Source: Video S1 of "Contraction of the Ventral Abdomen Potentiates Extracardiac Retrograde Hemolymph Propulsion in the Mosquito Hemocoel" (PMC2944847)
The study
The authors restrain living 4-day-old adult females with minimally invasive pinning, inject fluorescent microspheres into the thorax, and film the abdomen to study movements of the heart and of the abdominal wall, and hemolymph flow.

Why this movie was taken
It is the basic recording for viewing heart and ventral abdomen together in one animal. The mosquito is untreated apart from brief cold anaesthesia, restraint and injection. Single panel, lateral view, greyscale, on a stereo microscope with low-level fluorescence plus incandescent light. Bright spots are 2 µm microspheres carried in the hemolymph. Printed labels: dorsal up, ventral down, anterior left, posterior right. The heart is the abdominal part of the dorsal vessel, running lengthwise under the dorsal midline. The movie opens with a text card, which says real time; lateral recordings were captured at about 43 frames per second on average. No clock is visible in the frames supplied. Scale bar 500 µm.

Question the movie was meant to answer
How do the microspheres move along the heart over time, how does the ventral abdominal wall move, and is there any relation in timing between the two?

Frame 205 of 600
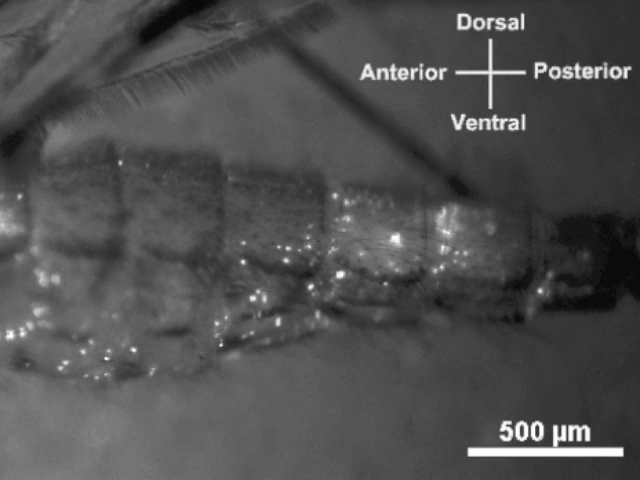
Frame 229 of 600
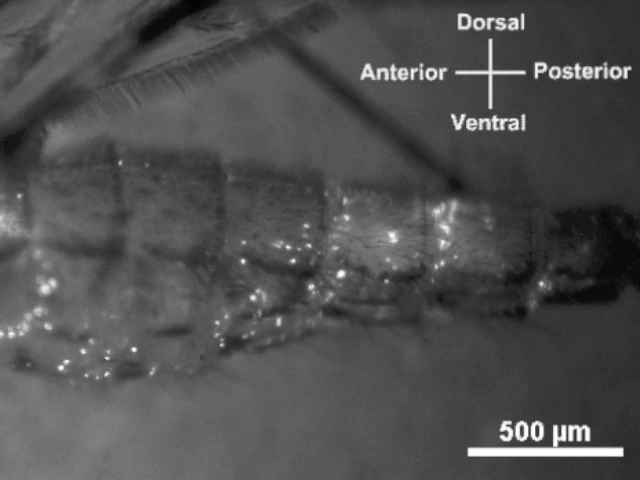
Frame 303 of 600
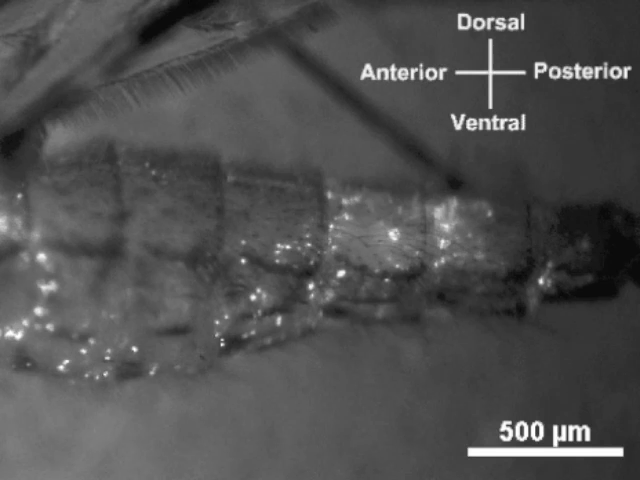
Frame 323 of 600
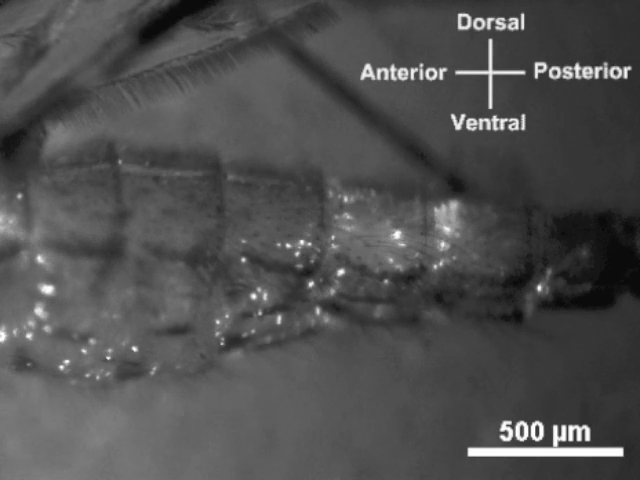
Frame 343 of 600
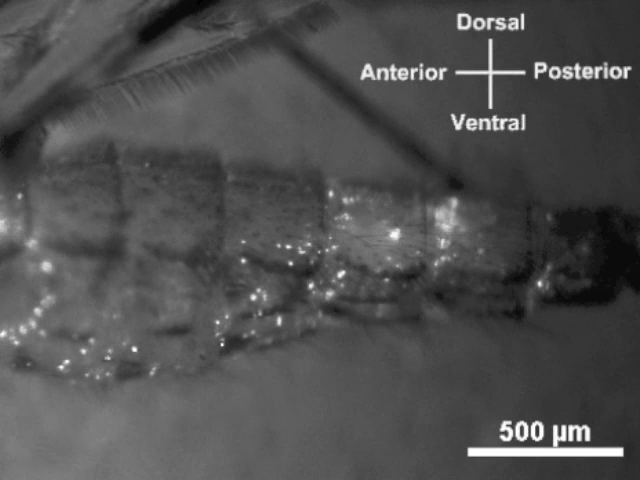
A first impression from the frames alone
Wall strokes are gated by heart direction: late start in headward runs, none during tailward beats, stop at the reversal. Seen (frame-by-frame notes): strokes peak at 156-208, 324-415 and 562-592, all in headward runs or at their end. None falls in the tailward runs (211-261, about 430-507). Both filmed starts came only after about five headward beats, and both completed bouts ended at the reversal. Headward beating is therefore not sufficient for strokes. Inference: a shared neural command with a delay, or pressure or filling that builds over several headward beats, could recruit the wall. The asymmetry (slow on, abrupt off) is the informative part. Only one animal and two complete transitions were filmed.

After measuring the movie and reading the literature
Mosquito belly strokes accompany headward heartbeats
The mosquito's belly wall pumps in bouts that start about a second after the heart turns headward and end when it turns back, which is the result the source paper itself reports and plots from this very movie.

What cannot be tested comes first: these movies do not reveal why the wall strokes wait. That would need nerve or pressure recording, or a silenced heart.

What is seen is timing, in one animal. Pulses of bead light reach the front of the heart about three frames after the back in headward runs and about three frames before it in tailward runs. Headward runs span 153-194, 280-412 and 520 onward; tailward runs 214-265 and 433-507. Tracking the ventral wall gives fourteen strokes of 1.5-2.9 pixels, against a static control varying by less than 0.1 pixel within periods. Thirteen fall within headward runs, one falls in the pause at a reversal, and none occurs during fourteen tailward beats. Both filmed starts come after five headward beats, about 1.3 seconds; both complete bouts end at the reversal. The first reader's observation is therefore right, with two limits: the wall's posture relaxes slowly after strokes stop, and a lone tip flick at 457 lies in a tailward run.

The other two movies show the same order, clearly in S3 and less clearly in S2, but there heart direction comes from the authors' captions.

None of this is new. The paper's Figure 2 is a trace of this very movie, with the same 4, 7 and 3 strokes starred over shaded heart directions. In 30 mosquitoes, bouts start only in headward periods, on average 21% in, and end at or near the reversal; 5.5% end after it. The mean start lag is 0.79 seconds, so 'about five beats' describes a late-starting example and not a rule. The discussion already offers the pressure-build-up explanation.

Two tests bear weakly on cause. Twelve scorable strokes show no preferred place in the beat cycle (R 0.20, p 0.63), whereas mid-heart pulses, known to be locked, give R 0.90. So strokes do not appear to be set off beat by beat. Against this, the first stroke of both starts falls almost on a beat, and weak coupling could be missed. The second test, whether a shift of the tail tip announces a bout, failed: shifts of equal size occur early in tailward runs.

Verdict: a real pattern, correctly seen, and the central published result of the source paper. The 'shared command or filling' inference stays untested. Interest as a new finding is low.

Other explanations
1) Chance overlap of two unrelated rhythms: <0.02. 0 of 14 strokes during tailward beats here; paper 100% of bouts start anterograde, n=30. Against dismissing it from this clip alone: only three bouts.
2) Heart or specimen motion mistaken for strokes: <0.02. Strokes 1.5-2.9 px, static control SD <0.1 px, and headward beats before each bout have no strokes.
3) Each stroke triggered mechanically by one beat: about 0.1. Phase of 12 scorable strokes in the beat cycle is not concentrated (R 0.20, p 0.63), while the same measure on mid-heart pulses, a case known to be locked, gives R 0.90. Complete-bout intervals are 14-16 frames against beats of 8.2. Against my reading: the first stroke of both filmed starts falls almost on a beat (phases 0.99 and 0.89), so a beat could still trigger bout onset; and n=12 would miss weak coupling.
4) A fixed count of about five beats sets the start: about 0.1 as a rule. 2 of 2 here, but the paper's mean start is 0.79 s, 20.7% (SD 11.8) into the period, about three beats at this animal's 3.6 Hz (inference).
5) Restraint artefact: <0.05. The authors report the pattern in unrestrained animals, data not shown.

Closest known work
Nearest, opened: PMC2944847 (source) has the same finding, the same movie and n=30. Left as new: only the absence of beat-by-beat phase locking in one clip (12 strokes), a small addition. Opened by word search only, no match: PMC6121077 (adult An. gambiae retrograde flow) and PMC5027632 (larvae). Abstract or opening only: PMC3061581 (Manduca pupae MRI, abdominal movements with circulation; no direction-gated bouts in the abstract) and PMC3713048 (FlyNap effects on An. gambiae heart). Older non-open work on other insects was not reachable.

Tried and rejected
Tip posture shift before a bout: tested and not specific. Phase-locking of strokes to beats: tested with a positive control, not found. Whole-frame difference as a stroke signal: spoiled by duplicated frames and periodic jumps. 'Tailward' beat at 578: pairing error. Small leg/pin patch as static control: up to about 0.8 px apparent motion, so the larger static area was used. Heart direction in S2 and S3 from pixels: not attempted, captions used. Fixed five-beat rule: not supported by the paper's mean lag.

